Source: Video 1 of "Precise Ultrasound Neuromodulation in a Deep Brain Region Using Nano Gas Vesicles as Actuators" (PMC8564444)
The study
The authors add gas vesicles, nano-sized gas-filled protein shells from cyanobacteria, to neurons and apply low-intensity ultrasound, to test whether the vesicles can act as local actuators of the sound.

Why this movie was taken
It is part of the first tests in culture. Rat primary cortical neurons express the calcium sensor GCaMP6s (green, brighter when calcium rises). Gas vesicles (0.8 nM) are in the medium. If Video 1, eight ultrasound pulses (1.0 MHz, 0.20 MPa) are given; each stimulus normally lasts 300 ms. Single panel, widefield epifluorescence; the methods give illumination at 1 Hz. No clock or pulse marker is visible in the frames checked. The length of the white scale bar is not stated.

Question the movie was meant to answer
Does GCaMP6s fluorescence change in these neurons during the ultrasound series, and if so when and in which cells?

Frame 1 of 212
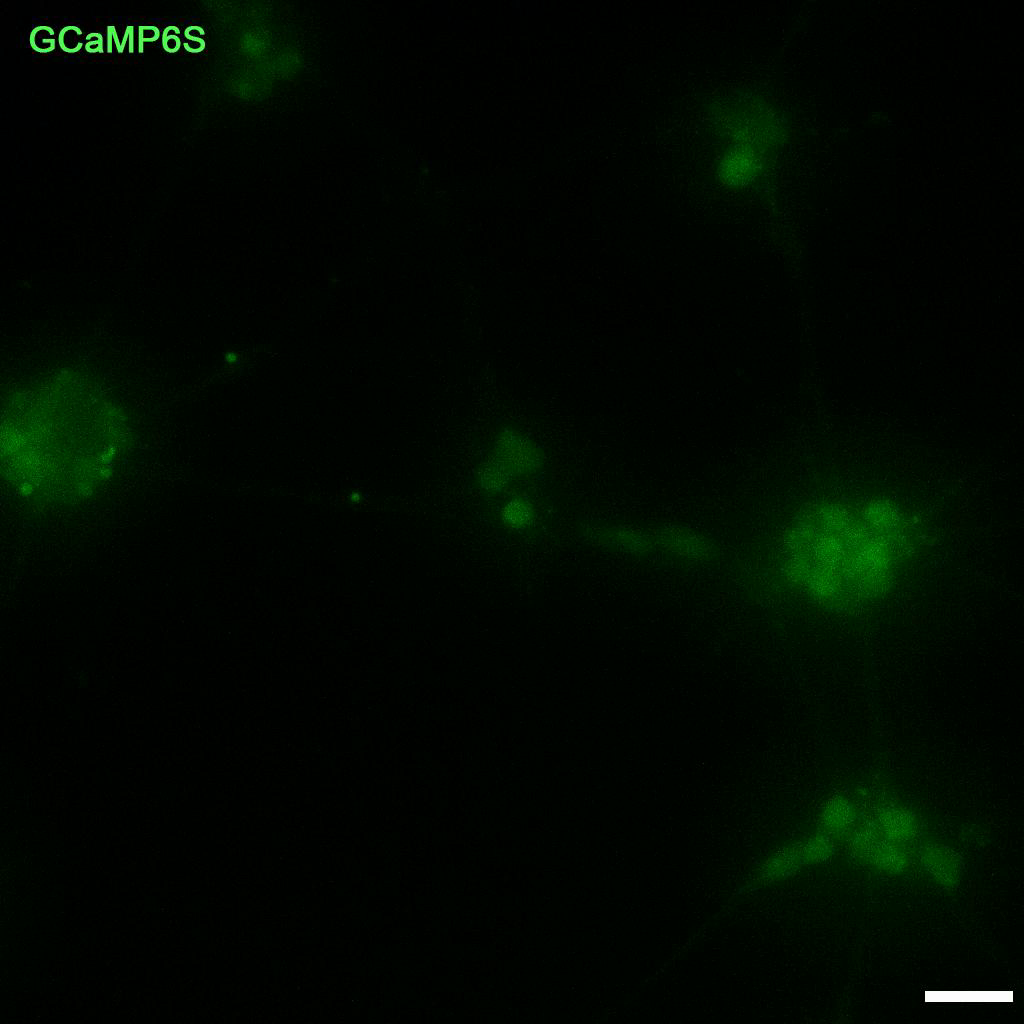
These rat cortical neurons have gathered into clumps of rounded cell bodies, and faint neurites run between some clumps, so signals could pass from one group to another. Each neuron normally holds cytosolic calcium near 100 nM by pumping it out or into stores. When it depolarises, voltage-gated channels and glutamate receptors let calcium in; GCaMP6s binds it and brightens, then fades over a second or more, so the sensor reports spiking only indirectly and smooths fast bursts.

The experiment asks whether gas vesicles, unlabelled here, can turn weak ultrasound into a local mechanical push on the membrane. Their gas is far more compressible than water, so they probably oscillate or scatter sound near the cell, which could open mechanosensitive channels; calcium might then spread by firing and synapses.

For now the somata give a dim, fairly even signal and the neurites barely show, consistent with low resting calcium, though one frame cannot prove quiescence. Differences between cells may reflect sensor expression, or stacking and defocus within clumps. The clump at the left edge carries small bright puncta, and two more lie along or near thin processes; these are possibly sensor aggregates, debris or neurite swellings, and need not mean active calcium entry.

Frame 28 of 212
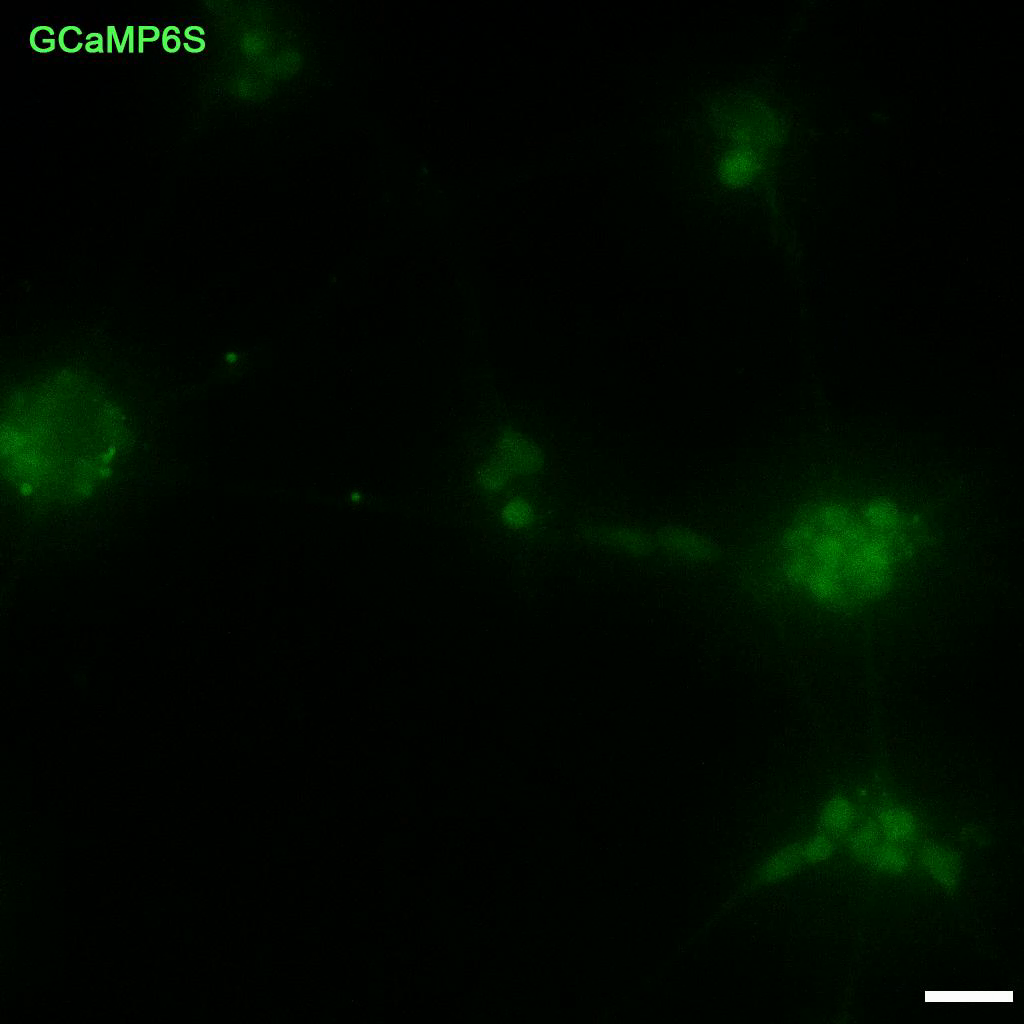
The neurons are holding their resting calcium: each clump's GCaMP6s signal stays within about two percent from frame 1 to 28, and no single soma shows a transient above flicker. Calcium extrusion and store uptake therefore keep pace with leak and any sparse firing. This strengthens the earlier hint of quiescence. Cortical cultures often fire spontaneous network bursts, which would light up connected clumps together, and none appears; isolated spikes could still be too small or brief to register.

The bright puncta in the left clump and along the processes also stay in place at nearly constant brightness. Since the somata are equally flat, this does not tell sensor aggregates or debris from neurite swellings holding resting calcium.

Gas vesicles alone are therefore not visibly driving activity here. No sign of a pulse is shown in these frames, so this is probably the pre-stimulus baseline.

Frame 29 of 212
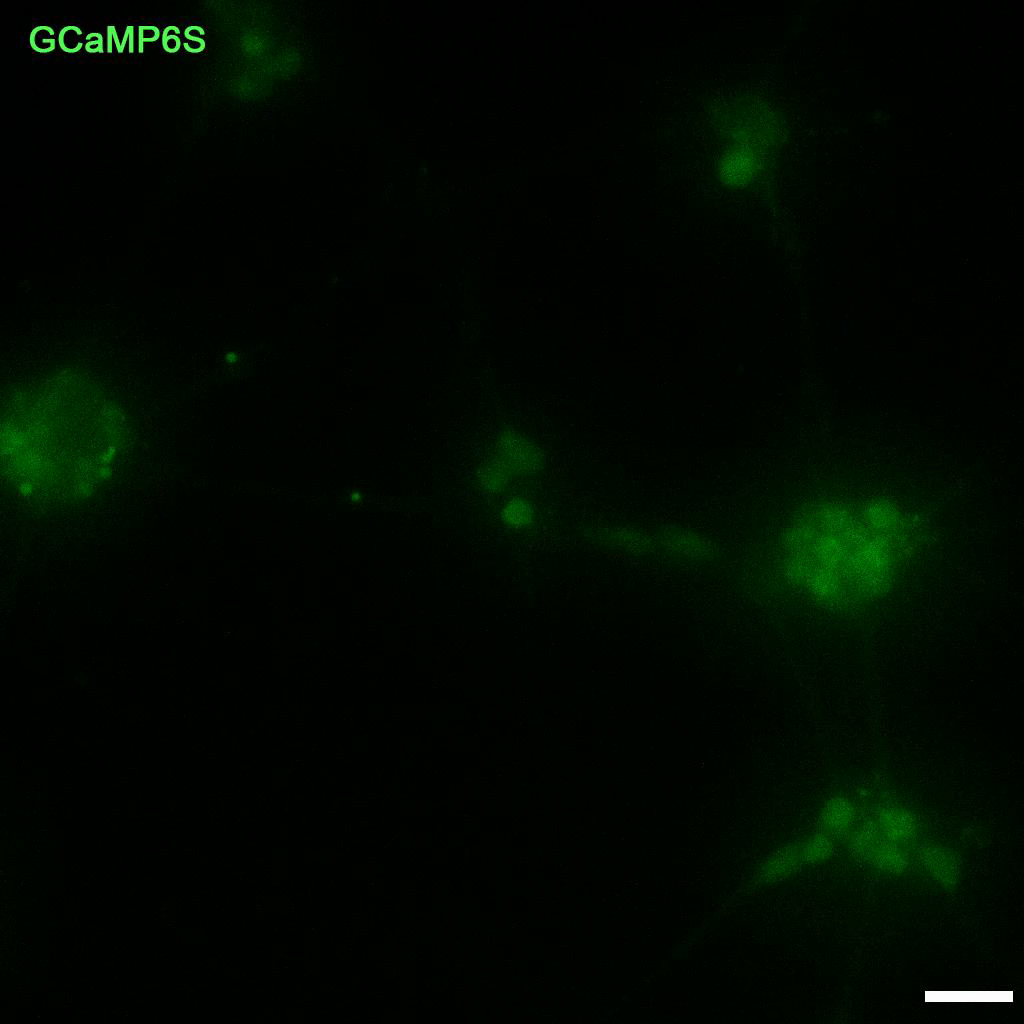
The neurons are still at rest. From one frame to the next no soma, clump or process brightens beyond flicker: the large clump on the right changes by well under one percent, and the strand running from it to the clump below is no clearer than before.

If each frame is one exposure at 1 Hz, about a second has passed. In other neurons, GCaMP6s rises within a few hundred milliseconds of a spike burst and fades over a second or more, so a strong, synchronous response early in this interval should already show. None does, and no pulse is marked. With the frames before it, this gives about 29 seconds of steady signal, so calcium is stable in medium that already contains the vesicles, and later changes can be judged against it.

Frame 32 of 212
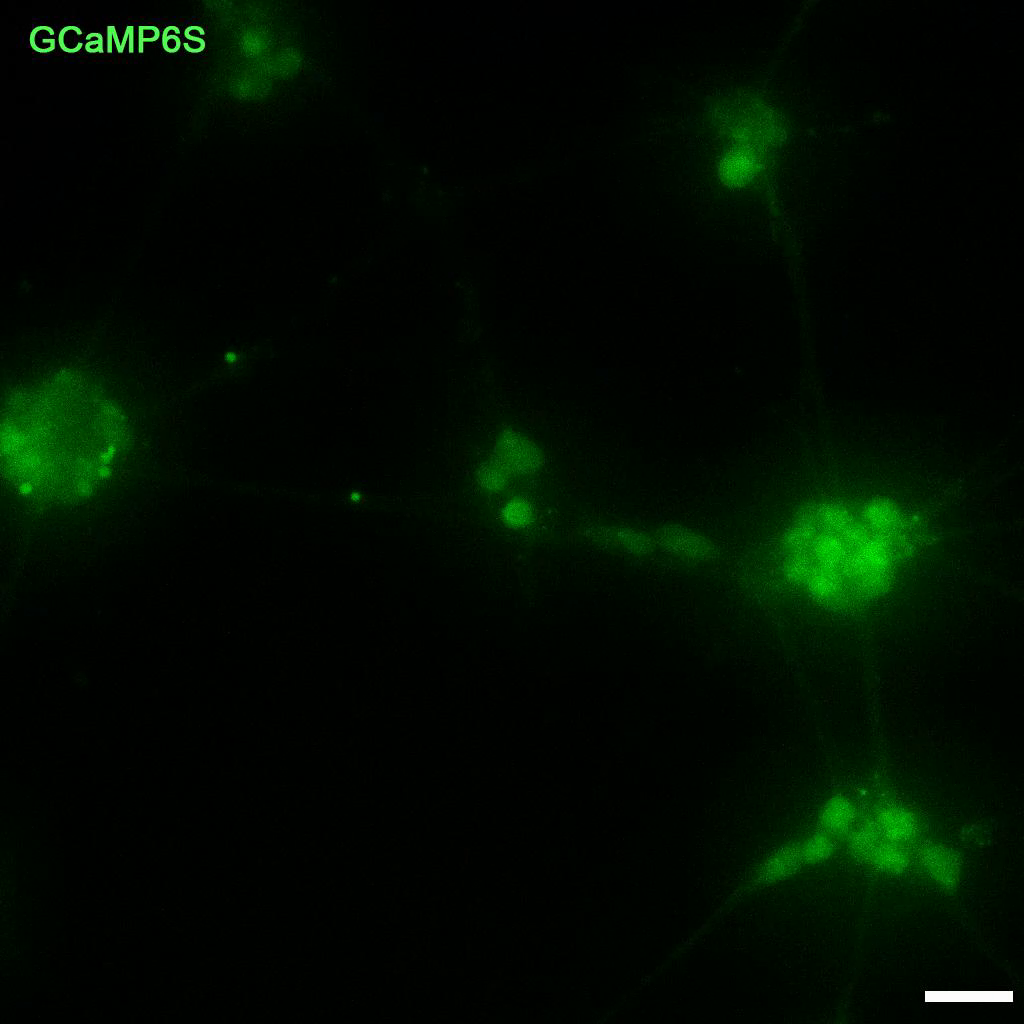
The neurons load with calcium across the whole field just after an ultrasound pulse. "US ON" appears in frame 30 with GCaMP6s still at baseline. By frame 32 the signal is up about 80 percent in the large right clump, the one below it, the central and upper-right groups and the bridging cells, and about 65 percent in the left and upper-left clumps. The clumps that look strongest mainly started brighter. Neurites and the isolated puncta brighten by similar fractions, so the puncta are probably swellings that hold working sensor.

Frame 31 catches close to a third of the rise everywhere, so onset is shared and 1 Hz cannot show a leading cell. Edges stay equally sharp, so refocusing is not the cause; a field-wide optical change is harder to exclude.

In similar cultures, vesicles plus ultrasound raised calcium where ultrasound alone did not, and blocking mechanosensitive channels cut the response to a third [PMC10937988]. That entry route is probable here, but without a vesicle-free control it is unproven.

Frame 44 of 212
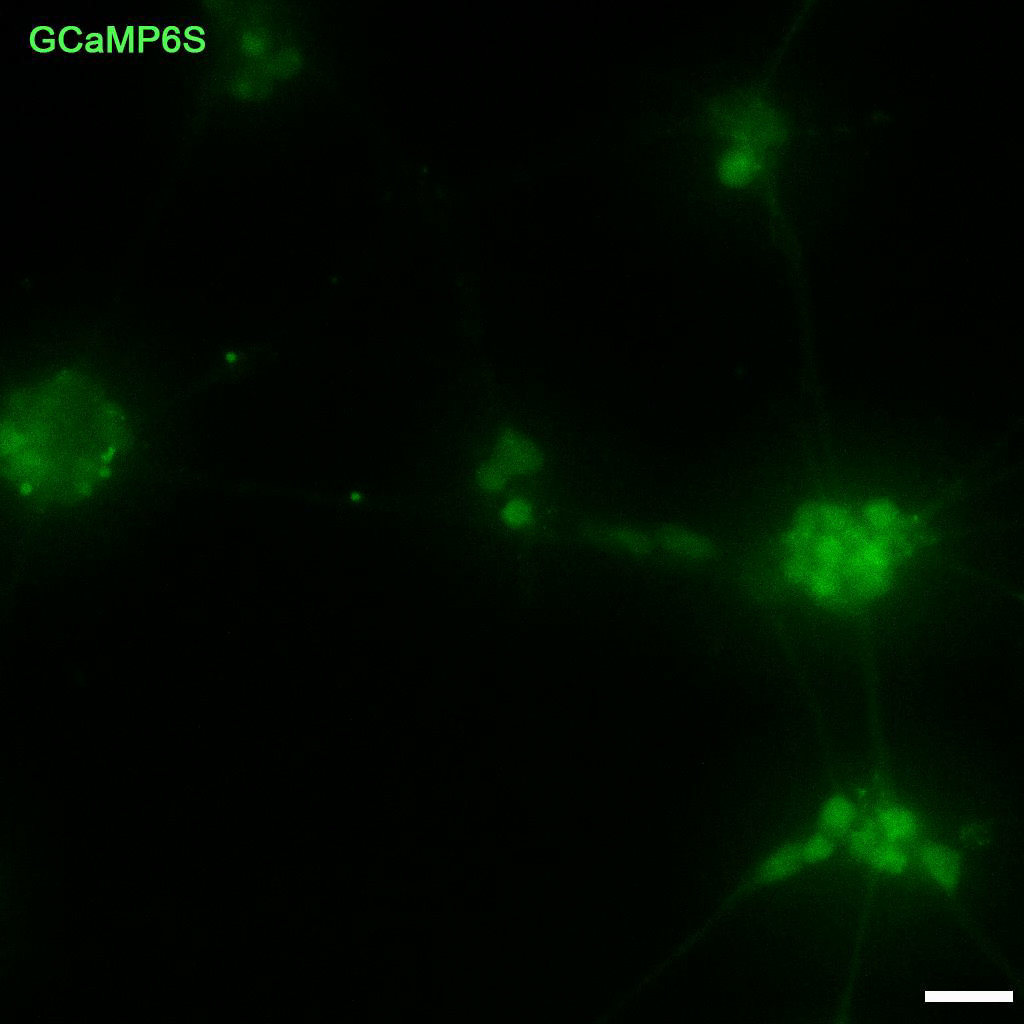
The neurons are clearing calcium after a plateau that ends at different times across the field. GCaMP6s stays high for about six seconds after the pulse in the left and upper-left clumps, about eight in the central and upper-right groups, and ten or more in the large right clump and the one below it, then falls within a few seconds. By frame 44 the left and upper-left clumps have lost about six tenths of their rise, the large clump about four tenths, and the one below it a quarter.

The isolated puncta fall in step with the clumps nearest them, so recovery follows location more closely than type of structure. That suggests something shared locally, such as the medium, released transmitter or moving vesicles, or a change in the light path, acting alongside each cell's pumps.

GCaMP6s releases calcium at about one to five times per second at 20 °C [PMC5138832], so sensor kinetics cannot explain a plateau this long. Continued entry roughly balanced by removal probably sustains it. The partial recovery argues against lasting, gross membrane rupture.

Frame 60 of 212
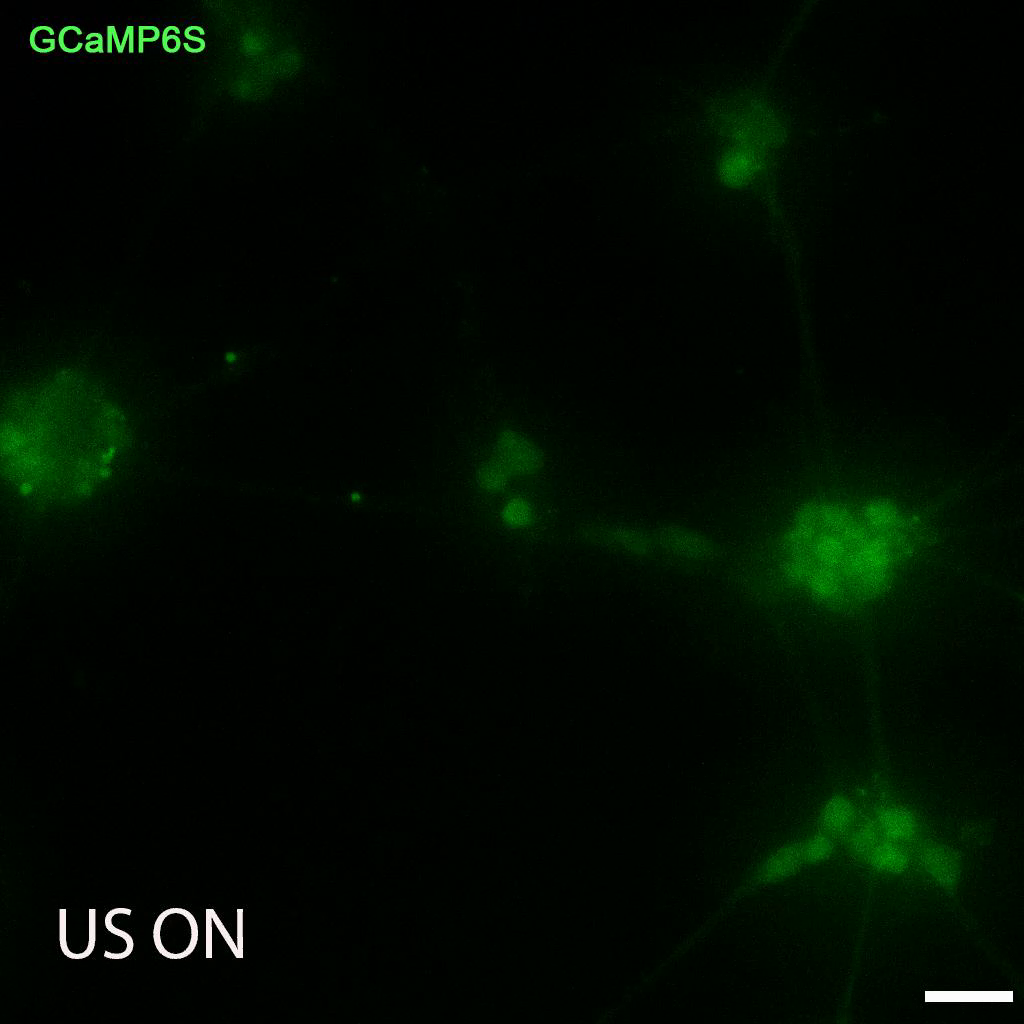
The neurons enter a second ultrasound pulse before they have fully cleared the first load. GCaMP6s falls quickly to about frame 50, then only creeps down. At frame 60 it is still about a quarter above the original baseline in the large right clump, a third above in the clump below it, and 15 percent above in the left clump. A fast phase followed by a slow tail suggests that rapid extrusion gives way to a lasting small leak, residual firing or slow return of calcium from mitochondria. With no spontaneous burst before the first pulse or during this recovery, the first rise looks evoked rather than a chance network event.

"US ON" returns 30 frames after the first marker, about 30 seconds at 1 Hz. The absence of a rise in this frame is not a failure, because the first response also began one frame after its marker. Edges are no softer than before, so the fall is not defocus.

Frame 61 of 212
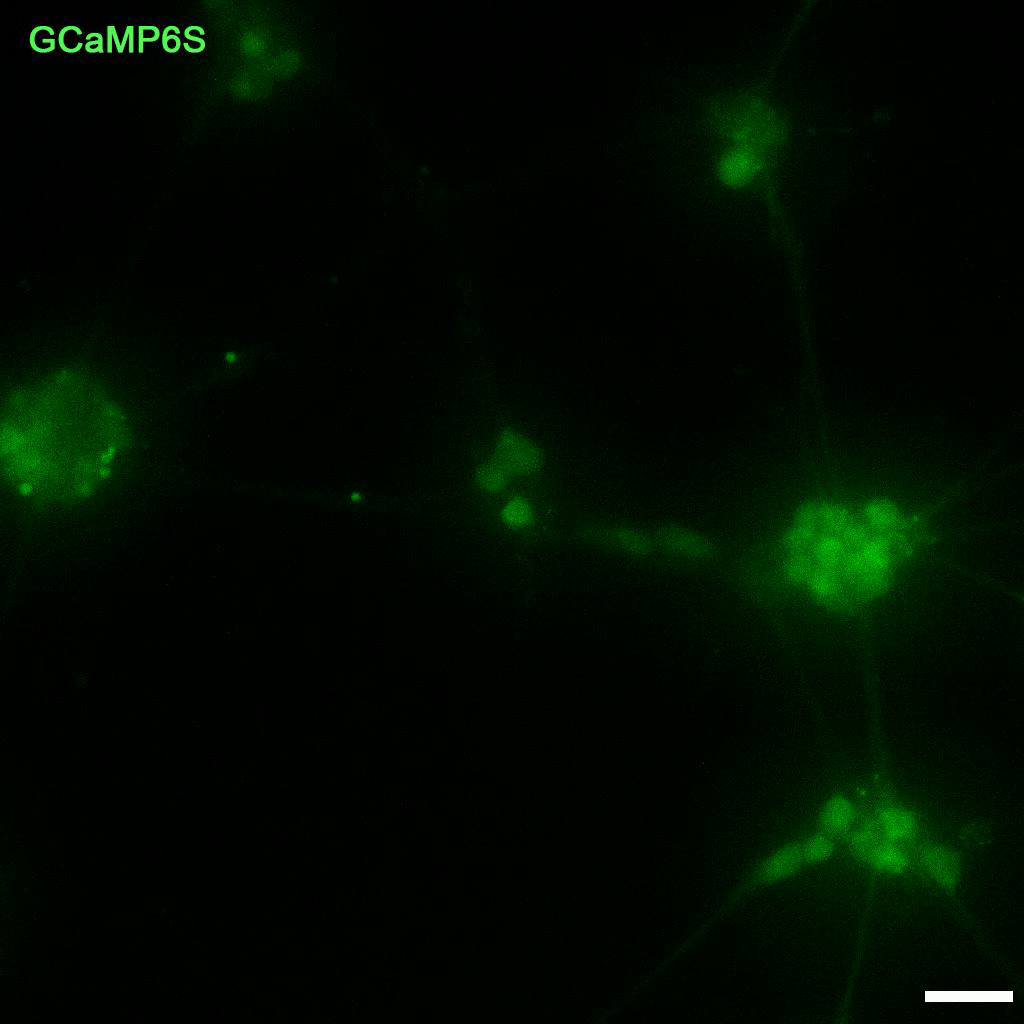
The neurons have begun a second calcium response. One frame after the pulse, with the marker gone, GCaMP6s is up by about a fifth in every clump at once, and the bridging cells and isolated puncta rise by similar amounts. The first pulse produced the same kind of partial, field-wide step in its first frame.

No clump leads. A signal spreading through slow synaptic relays between distant clumps could show a delay, but firing can cross this network in far less than one frame, so synaptic spread is not excluded. Direct action of the pulse on many cells is the simpler reading. In other cortical cultures, blocking synaptic transmission left the response to vesicles plus ultrasound almost unchanged [PMC10937988].

The fine processes are easier to see because they brighten, not because the image is sharper: edge contrast relative to brightness does not change and the cells do not move.

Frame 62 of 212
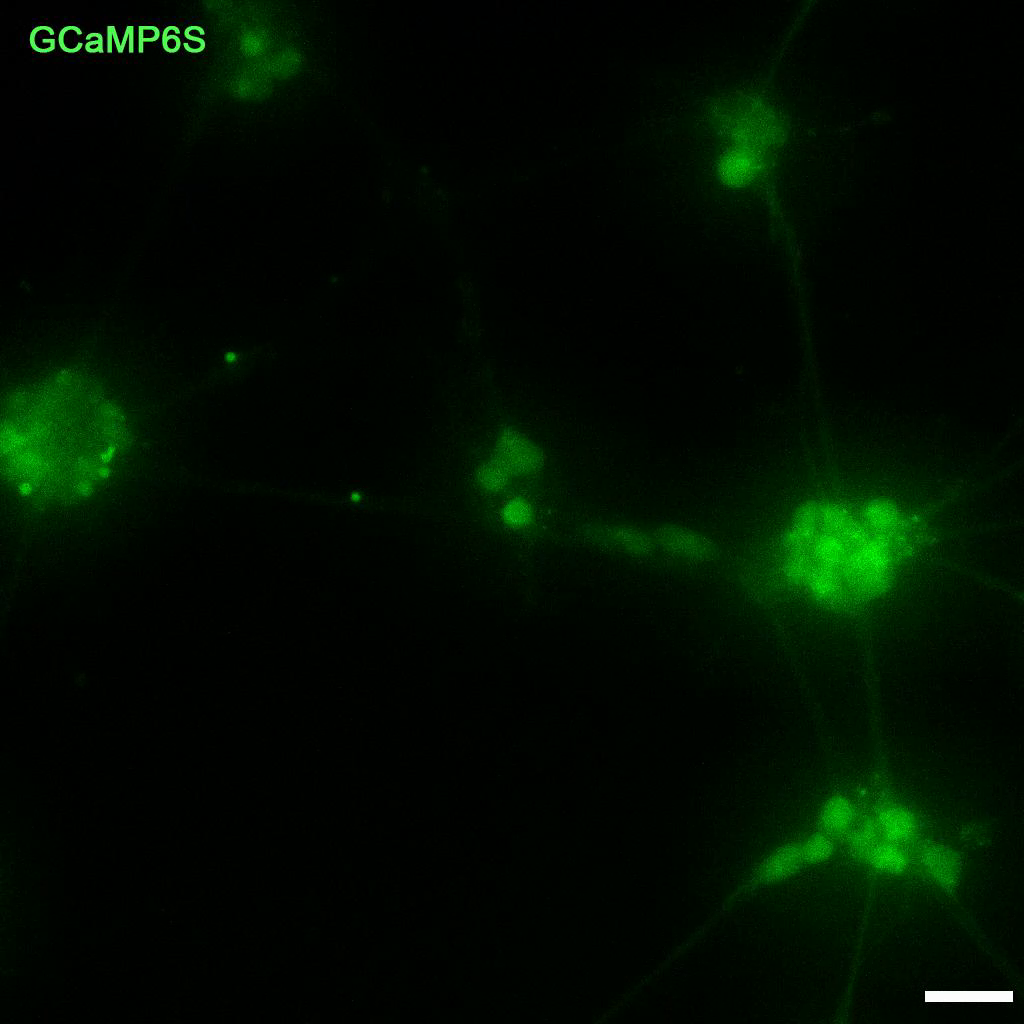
The neurons complete a second field-wide calcium response. GCaMP6s in frame 62 stands 50 to 65 percent above its pre-pulse level in every clump, in the bridging cells and in the isolated puncta, so the cells respond alike in proportion and the large right clump only looks dominant because it starts brightest. As after the first pulse, the climb takes two frames.

The total signal is higher than after the first pulse because the rise is built on calcium left over from it; the added part is up to about a tenth smaller. Partial inactivation of channels, or a smaller driving force and fuller stores, could each trim it.

The processes brighten with the somata, so calcium probably rises in neurites too. In other cortical neurons, ultrasound admits calcium through mechanosensitive channels, then TRPM4 and T-type channels amplify it without needing synapses [PMC8789820]. A repeat locked to the pulse makes chance bursting unlikely and shows that the cells stayed excitable.

